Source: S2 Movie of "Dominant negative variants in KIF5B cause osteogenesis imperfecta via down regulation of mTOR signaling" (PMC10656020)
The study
The authors examine a KIF5B missense variant, p.Thr87Ile, found in two people with a skeletal disorder. They use CRISPR/Cas9 to make the corresponding change, Thr90Ile (T90I), in unc-116, the C. elegans counterpart of KIF5B, and test what it does in the worm.

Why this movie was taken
It is part of the swimming test. The label "T90I hets" means the worm is heterozygous, with one T90I copy and one wild-type copy of unc-116. In the methods, worms picked as late L4 larvae are tested about 24 h later on a plate flooded with PBS, after about 30 s to adapt to the liquid, and videos are analysed with WormLab software. This is a single panel showing one dark worm on a pale background, with no fluorescent marker described. The printed clock runs from 00:00 to 00:29 s. Scale bar 500 µm. A separate movie, not shown here, films a wild-type control (VC2010).

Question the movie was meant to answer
How does a worm with one copy of the T90I variant move in liquid, in the shape and rate of its body bends?

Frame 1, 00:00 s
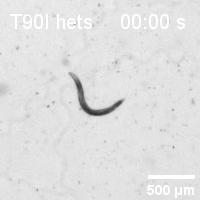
The swimming worm bends by contracting muscle on one side while the other relaxes. Four strips of body-wall muscle run along a pressurised, elastic body. Cholinergic motor neurons excite one side while GABAergic neurons inhibit the opposite side, and stretch feedback helps pass the bend along the body. In liquid, wild-type adults typically thrash in broad C-shapes at roughly one and a half to two cycles per second.

UNC-116 is the motor heavy chain of kinesin-1, which carries cargo such as mitochondria and synaptic components along axonal microtubules. T90 lies in the motor domain's nucleotide-binding P-loop, so the change could impair ATP-driven stepping. Heavy chains work in pairs, so in a heterozygote mutant subunits could also poison dimers with normal ones. The experiment asks whether that shows up as weaker, slower or poorly coordinated bending.

Here the worm, about 0.9 mm long, holds one deep bend through mid-body and a shallow opposite curve toward its paler end, probably the head, where the pharynx lets more light through than the dark gut. Its muscles can therefore produce, or at least hold, strong curvature. One frame cannot separate an active stroke from a held posture, nor give a rate.

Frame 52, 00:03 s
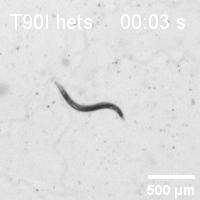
The worm bends to both sides, so dorsal and ventral muscles can each shorten in turn, but at first only its paler half switches sides. The probable head end swings one way and back within about 1.5 s, passing through a broad C near 1 s. The bend it starts next moves inward over about a second, as expected when head motor neurons lead and stretch feedback recruits the next segments. That bend stops near mid-body. The rear half keeps its opposite bend throughout, so alternation does not reach it, and from about 1.7 to 3.1 s the pose barely changes beyond slow flattening of the anterior bend. This is a true slowing, not fast thrashing caught in phase.

Just after 3 s activity starts at the other end. Muscles near the darker tip shorten on the side opposite to the bend held there, and by 3.6 s this new bend is spreading inward. The order of bending has therefore switched, probably as A-type motor neurons take over from B-type ones. Wild-type swimmers would complete two or more cycles during the near-pause, but hesitation also occurs in normal behaviour, so this alone does not show a T90I effect.

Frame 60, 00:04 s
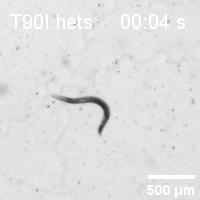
The worm sends a bend along its body in one smooth, slow stroke. The muscles near the darker end shorten into a deep hook whose peak moves inward, and a slight counter-bend starts at that tip. The opposite bend shifts toward the paler end and flattens there.

The wave therefore runs from the darker end to the paler one. A wild-type worm filmed in the same test starts its bends at the paler end and advances that way, which supports the paler end as the head. This is then probably backward swimming, driven by A-type rather than B-type motor neurons, although anatomy alone is not decisive at this resolution.

In about half a second the pose changes steadily in one direction, covering only part of a cycle. Typical wild-type thrashing would nearly complete one in that time, so this stretch is slow rather than fast thrashing sampled in phase. The deep hook shows that the muscle can still bend strongly, so poor motor drive, perhaps from impaired axonal transport, is a plausible guess. A brief slowing remains possible.

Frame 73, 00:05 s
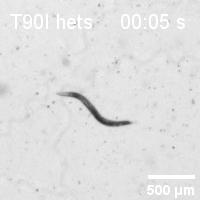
The worm carries the deep bend through to its paler end while the darker end starts the opposite one, completing roughly half a bending cycle. The muscles that made the hook relax at the darker end and their antagonists shorten, so this end swings outward and curls the other way. The old bend moves into the paler end, flexes it, then flattens, leaving a shallow S.

This supports a travelling wave, with excitation and cross-inhibition still alternating and neighbouring segments still coupled. The reversal takes about a second, or roughly half a cycle per second, well below typical wild-type thrashing, so the slowness now extends beyond one stroke. Slow cycling with intact order fits weak motor drive, perhaps from poor kinesin-1 delivery to synapses, but the movie cannot show transport.

The body moves about 70 µm toward its darker end, the thrust expected of a wave running the other way, so the probable tail leads and the worm is backing up.

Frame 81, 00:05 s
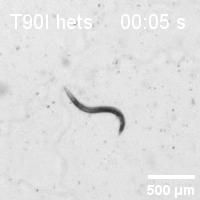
The worm completes the cycle that began with the hook near 4 s: muscles at the darker end switch sides again and shorten into a new deep hook of that same sense. The tip starts to turn while the previous bend is still just behind it, then the hook deepens quickly, within roughly a third of a second. The older bend is pushed toward mid-body and beyond, and the paler end swings over as its earlier curve fades.

Bends have now started at the darker end on both sides in turn, which suggests its motor circuit is alternating regularly and the body relays each bend onward. A full cycle of roughly one and a half seconds revises my estimate of half a cycle per second slightly upward, but remains below typical wild-type thrashing. Because the stroke itself is strong and fairly brisk, the slowness may lie partly in when the circuit switches sides rather than in weak muscle. How impaired kinesin-1 transport would cause that is a guess. The body backs up only about 30 µm during this stroke.

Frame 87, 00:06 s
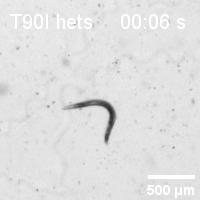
The worm passes its deep bend inward from the darker end toward mid-body, as muscle contraction shifts to segments farther along. At the darker end the shortened muscles relax, so that end straightens and its tip begins a slight curve the opposite way. The older counter-bend runs out at the paler end, which swings across the body axis, leaving one broad C.

The change is smooth, with no pause or twitch, and again runs from darker to paler end, so segment-to-segment coupling looks intact. The bend's peak advances only about a fifth to a quarter of body length in roughly 0.4 s, much slower than typical wild-type swimming waves. That weakens my idea that the slowness lies mainly in when the circuit switches sides: slow propagation contributes too. It resembles a crawling-like rhythm in liquid. Reduced motor-neuron output from poor kinesin-1 supply is a plausible guess, but untested here.

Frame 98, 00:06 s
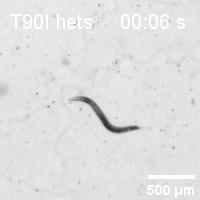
The worm hands motor activity to the opposite side and passes both bends toward its paler end. At the darker end the formerly relaxed muscles shorten: the tip turns outward first, then the new bend grows and moves inward. Meanwhile the old mid-body bend advances about two-fifths of body length, briefly flexing the paler end before it flattens there. The worm ends as an S, which fits excitation on one side and inhibition on the other, alternating in sequence along the body.

The clock stays within one second, and the bend still has not left the body, so propagation remains slow. Its two opposite bends lie roughly half a body length apart, so the wavelength is about one body length. Wild-type swimmers usually show longer waves, nearer one and a half. PBS is thin, so fluid drag is an unlikely cause. Weaker motor drive or altered stretch feedback from impaired kinesin-1 transport is possible, but this movie alone cannot test it.

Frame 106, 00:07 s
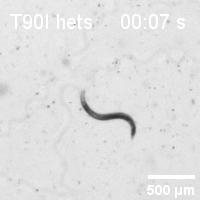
The worm switches muscle sides again at its darker end and starts a new hook, of the same sense as the one late in second 5. Cholinergic drive has presumably moved to the muscles that were stretched, while GABAergic inhibition lets their antagonists lengthen. The tip turns first and shallowly, then the hook deepens sharply in under a quarter of a second. Ahead of it, the previous bend advances about a third of body length to beyond mid-body, and the paler end straightens, then curves with it.

Two same-sense hooks, a little under two seconds apart, support a cycle of roughly 0.6 per second. The opposite bends again lie less than half a body length apart, so the short wavelength recurs. The order is regular and the stroke brisk, so muscle can contract well. Reduced or delayed motor drive remains a guess. The body shifts slightly further toward its darker end, as expected from this wave's thrust, so the backward swimming continues.

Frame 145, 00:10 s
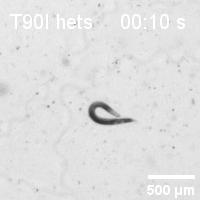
The worm breaks off its alternating rhythm and curls its paler end into a closed coil, then begins to unfold. Muscles on one side keep shortening through that half of the body until the blunt tip meets or overlaps mid-body. It stays coiled for about 1.7 s, while the hook at the finely pointed darker end fades instead of growing into another full stroke. By 10 s the coil has opened into a hairpin, with its bend moved back toward mid-body.

The blunt, pale end leading this turn is probably the head, in keeping with the preceding waves having run tail to head, as in backward swimming.

A reversal followed by a deep head curl resembles an omega turn, which in escaping wild-type worms is a tight ventral bend that changes their direction [PMC3614513]. Sustained coiling also occurs when motor excitation and inhibition are unbalanced, so a T90I effect is possible but unproven. The muscle is clearly strong enough to bend deeply; alternation, rather than contraction, has stalled here.

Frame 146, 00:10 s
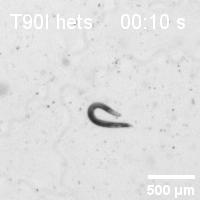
The worm is unfolding from its coil, briskly but without yet starting a clear counter-bend. Within less than a tenth of a second the two arms visibly part: the paler arm straightens and lifts away, and the finely pointed end swings outward. Muscles on the inside of the turn still hold most of their contraction just ahead of mid-body, so the hairpin persists. The release therefore begins in the paler arm, while the deep bend itself stays where it is, and this interval is too short to show any bend travelling.

The pale zone stops abruptly where the dark gut begins, roughly 150 µm from the blunt tip, about an adult pharynx length, which strengthens the head assignment.

The clock stays within one second, so this short interval cannot give a rate. Muscle relaxation and body elasticity could account for the opening, and nothing here isolates a T90I effect.

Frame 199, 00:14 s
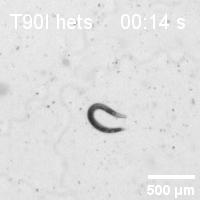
The worm coils a second time to the same side and holds it, so the opening at 10 s was not a lasting exit from an omega-like turn. The arms first part for about half a second, and the paler tip even bends slightly outward. Then muscles on the inner side of the paler half shorten again, and the tip sweeps in to meet the body by about 11.2 s. The coil stays closed for nearly three seconds, then opens quickly into a broad C by 14 s, with only a slight counter-bend at the pale tip.

Meanwhile the darker end flexes slightly one way and then the other, so its muscles still switch sides while the coiled half does not. The stall is therefore regional, not whole-body paralysis. Typical wild-type swimmers would complete six or more cycles in this time. Excess excitation on one side or weak cross-inhibition, perhaps from poor synaptic supply by kinesin-1, is a plausible guess; a behavioural pause in a curled posture is another.

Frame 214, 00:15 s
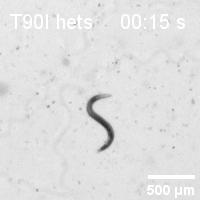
The worm leaves its stalled posture and restarts alternating strokes. For roughly the first 0.4 s the broad C barely changes. Then muscles on the opposite side shorten at the darker end, which swings outward and curls into a counter-bend that deepens over about half a second. The paler end first flexes inward, losing its slight counter-bend, then swings back out as the old bend moves from mid-body toward it.

The wave again runs from darker to paler end, so the tentative counter-bend at the pale tip did not start a forward wave, and the worm is probably bending in its backward pattern again. The coiled half can also release and rejoin the rhythm, which argues against permanent muscle or neural block; a temporary imbalance in excitation and inhibition, or a behavioural pause, fits better. A T90I effect on motor-neuron supply remains a guess.

The resulting S has opposite bends about half a body length apart, repeating the short wavelength. This stroke is fairly brisk, so the interruption, rather than contraction speed, has cost the most cycles here.

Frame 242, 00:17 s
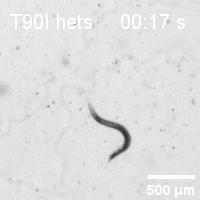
The worm now sustains its rhythm, completing a full cycle and starting the next without another coil. Muscle contraction passes inward from the darker end, so the first bend crosses mid-body and runs out at the paler end in a little over a second. Behind it, the opposite muscles shorten and send a counter-bend along the same path, then the sides switch again into a deep hook. Both sides therefore excite and relax in turn along the whole body, including the half that had coiled, which further supports a temporary stall.

Two same-sense hooks about 1.6 s apart again give roughly 0.6 cycles per second, so the slow rate persists even without the interruption. Slow motor output from impaired kinesin-1 supply remains a guess.

The body advances roughly 150 µm toward the darker end, so the waves produce net thrust. With the pale end as probable head, this is sustained backward swimming, which a wild-type worm in the same test does not show: it travels with its paler end leading.

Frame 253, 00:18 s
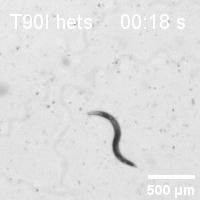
The worm completes the next half-cycle: its darker end releases the deep hook and bends the opposite way, while that hook travels inward. Activity has presumably passed to the motor neurons of the other side, with GABAergic inhibition letting the formerly contracted muscles lengthen. The darker end straightens first, swings across the axis, then curls outward as the new bend moves in behind the tip. Ahead of it, the old bend advances about a third of body length, and the paler end loses its counter-bend early and joins this bend.

The darker end has swapped one bend for its opposite at about the same body position in roughly 0.7 s. That again implies about 0.7 cycles per second, matching the slow rate seen since 15 s, without a pause. The two bends lie only about a third of body length apart, so the wave looks even shorter than I estimated and more crawling-like. The new bend is shallower than the hook, but may still be deepening. Weaker motor drive from impaired kinesin-1 supply remains a guess.

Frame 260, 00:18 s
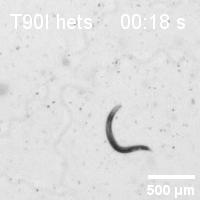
The worm carries the bend begun at its darker end across most of its body, turning the S into a broad C. Muscles on the inside of the new bend shorten further near the darker end, so a shallow curve sharpens to nearly a right angle. The opposing bend runs out through the paler end, whose tip is the last part to reverse. It still points the old way after the body behind it has straightened, then swings across and curls inward. The darker tip meanwhile begins a slight counter-bend, presumably as motor excitation switches sides there.

The new bend was therefore still deepening, so its earlier shallowness is not evidence of weak motor drive. The reversal point crosses about half the body in roughly half a second, although the bend's peak moves little. This C occupies most of the body, so my very short wavelength estimate describes one phase, not the whole stroke. The rate remains slow, and no T90I mechanism can be isolated here.

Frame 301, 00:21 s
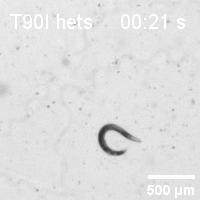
The worm stalls again, coiling its paler half for a third time instead of finishing the stroke that began at the darker tip. Muscles on the inside of the broad C keep shortening, so the paler tip sweeps in and meets mid-body within about a second, then stays there for well over a second. The darker end's slight counter-bend disappears and it flexes gradually the same way as the coil, so this time alternation fails along nearly the whole body.

Release is quick: in about half a second the paler arm swings out and straightens while the darker end curls further inward. The remaining bend therefore lies nearer the darker end, hinting at a wave running from paler to darker, as if leaving a turn with the paler end as head.

Recurrence in the same half makes a chance pause less likely. Biased excitation, weak cross-inhibition or repeated omega-like turning could explain it; a link to kinesin-1 supply remains a guess.

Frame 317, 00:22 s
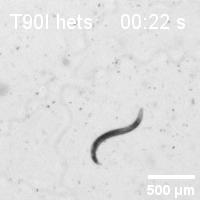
The worm breaks out of its coiled posture with a bending wave that now starts at the paler end. Muscles at the paler tip shorten first, curling that arm inward until the body briefly closes into a ring. The sides then switch: the arm straightens, its tip curls outward, and that counter-bend grows behind the tip while the old bend shifts toward the darker end, leaving an S.

This strengthens the reversed wave I only suspected at 21 s. The probable head now leads, so B-type motor neurons are probably driving forward bending, in contrast to the earlier backward swimming. The worm has so far made little headway in this new direction.

The paler half goes in and back out in under a second, faster than the earlier cycles, so muscle and motor circuit can work near wild-type pace for at least one stroke. That argues against a fixed limit on bending speed; slow backward waves and repeated coiling may contribute more. A kinesin-1 link remains a guess.

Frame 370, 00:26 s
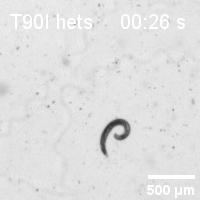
The worm loses the brisk rhythm it briefly regained and coils its paler half again, a fourth time and to the same side. The wave first keeps running from paler to darker end: the old bend flattens at the darker tip, the counter-bend moves in to mid-body, and the paler tip begins to curl back. Then the wave stalls. Between about 23.5 and 24 s overall bending falls to roughly half, the tip's curl fades, and the counter-bend weakens behind mid-body and re-forms a little nearer the head instead of running out at the tail. The body keeps a shallow S, so motor drive weakens and loses its order rather than ceasing. Muscles at the paler tip shorten again and the bend deepens and spreads inward, forming a coil within about 1.5 s that barely changes afterward.

Pale-end-first initiation again favours that end as head. This coil grows out of forward-like bending, without the preceding reversal typical of an omega turn. My 22 s suggestion that slowness belongs mainly to backward waves now looks too narrow, since the forward rhythm falters too.

Repeated coiling to one side suggests a persistent bias in excitation or cross-inhibition, or strongly biased turning. A kinesin-1 link remains a guess.

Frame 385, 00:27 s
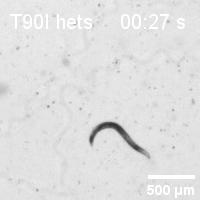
The worm releases its fourth coil, and the release starts at the paler tip. Over roughly the first 0.4 s the tip uncurls until it touches mid-body, so the loop probably closes because muscle there is lengthening, while the segments behind still hold their contraction. The rest follows fast: in another 0.4 s or so the paler arm straightens, sweeps past the darker end and swings outward. The remaining bend now lies in the darker half, with a shallow counter-bend behind the pale tip.

This order fits a paler-to-darker wave, again favouring the paler end as head and forward drive. Elastic recoil could help open the coil, but the counter-bend suggests that the opposite muscles are being excited too.

The quick exit, like the one at 21 s, argues against a general inability to relax or move fast. The defect, if it is one, looks more like delayed switching of sides, perhaps from weak cross-inhibition; a kinesin-1 link remains a guess.

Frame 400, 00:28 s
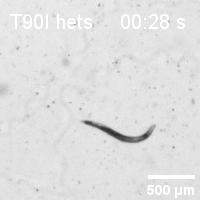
The worm swims in the forward-like pattern again, and this time its paler half bends to the coil-prone side and lets go. Muscles at the paler tip cut short the shallow counter-bend and shorten on the side that has coiled four times, making a hook while the older bend flattens out in the darker half. Within about half a second the tip swings back out, and the opposite muscles build a clear counter-bend. The hook meanwhile moves through mid-body and weakens toward the darker end.

Motor excitation and cross-inhibition are therefore probably alternating here, and pale-end-first bending again favours that end as head. Roughly one cycle takes about a second, faster than the earlier 0.6 per second but still below typical wild-type thrashing.

My delayed-switching idea can hold only intermittently, since the same segments now switch promptly. Unstable motor output, perhaps from reduced synaptic supply by kinesin-1, remains a guess, as does behavioural turning.

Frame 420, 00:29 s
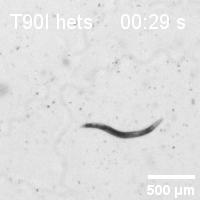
The worm keeps up its forward-like rhythm, but its bends are now unequal on the two sides. Muscles opposite the coil-prone side deepen the bend in the paler half, and the bend passes into the darker half as the paler tip switches sides. The coil-prone side then makes only a shallow bend, which flattens within a few tenths of a second. Its antagonists take over again, forming a broad C and then a deep hook at the paler end, which opens out as the darker end flexes the other way.

The coil-prone side is therefore the weaker one here, so my idea of a persistent one-sided bias looks too simple; drive to the two sides is more likely fluctuating. Deep bends recur about a second apart, again below typical wild-type thrashing, with almost no net advance.

Over the recording, slow cycles and repeated coils recur although muscle can still bend strongly. Unsteady motor output from impaired kinesin-1 supply fits but remains a guess; one worm without its control cannot establish a T90I effect.

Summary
The worm swims by shortening body-wall muscle on one side while the other lengthens. Motor-neuron excitation, cross-inhibition and probably stretch feedback pass each bend along the elastic body. In the first 3 s only the paler half, probably the head half, switches sides; its bend stops at mid-body and the worm nearly pauses. From just after 3 s to 8 s, bends travel from the darker to the paler end at roughly 0.6 cycles per second, and the body moves about 270 µm darker end first, so this is probably backward swimming. The paler half then coils at about 8.5–10.2 s and again at about 11.2–13.9 s, opening to a broad C by 14 s. Slow backward alternation resumes at 15–18 s, and a third coil closes at about 19.3–21.2 s. On leaving it, the worm reverses its wave, so bends start at the paler end at 22 s. This forward rhythm stalls near 24 s, and after a fourth coil at about 25–27 s cycles take about a second, with unequal bends by 29 s and little advance. Strong hooks and quick releases show that muscle can contract and relax well, so timing and side-switching are what falter. UNC-116 moves cargo along axons, so unsteady motor output is plausible, but transport was not visible.

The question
The movie answers partly. This heterozygote bends deeply on both sides, but its coordinated waves run at about 0.6 cycles per second (3–8 s, 15–18 s), rising to about one (27–29 s). The wild-type worm in the companion movie makes about 1.8 almost without interruption, with waves about one and a half body lengths long that start at its paler end and carry it forward. It bends deeply once, near 26 s, but resumes within about half a second and never closes a coil. The heterozygote's backward waves are about one body length long and more sharply curved. Its shapes range from a broad C or hook (6 s) to an S (15 s). Four coils of the same half interrupt the rhythm for roughly eight seconds in total and lower the overall count. So this worm moves slowly and irregularly without being paralysed. In other work, a reduced-function unc-116 mutant had a very low body-bend rate in liquid [PMC11423817], and removing UNC-116 from neurons alone disrupted locomotion [PMC13070256], so a neuronal cause is reasonable. One animal of each genotype cannot show that T90I causes the difference, or how.

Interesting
1. The same half coils four times to one side, and during the second coil the darker end still flexes both ways. This could mean regional imbalance of excitation and inhibition, or biased turning. The coiling is clear and absent from the wild-type movie; its cause is uncertain. Test by scoring many worms of known dorsal-ventral orientation, imaging muscle calcium, and restoring normal UNC-116 in neurons or muscle alone.

2. The worm's longest regular stretches are probably backward swimming, whereas the wild-type worm travels forward throughout. The wave reverses after the third coil, and later cycles are somewhat faster, so forward and backward circuits may be unequally affected. I am sure of the reversal and fairly sure of the head, but the cycles are few. Test with a pharyngeal marker and calcium imaging of A- and B-type motor neurons.

3. The backward waves are about one body length long, shorter than the wild-type swimmer's, and so nearer to crawling. In wild-type worms, swimming in thin fluid has longer, faster and shallower waves than crawling [PMC4277086]. Incomplete adaptation to liquid, altered stretch feedback or backward swimming itself could explain this. Confidence is moderate, since only a few backward cycles could be compared with forward wild-type ones. Test with curvature kymographs of both genotypes, matched for direction, across fluid viscosities.

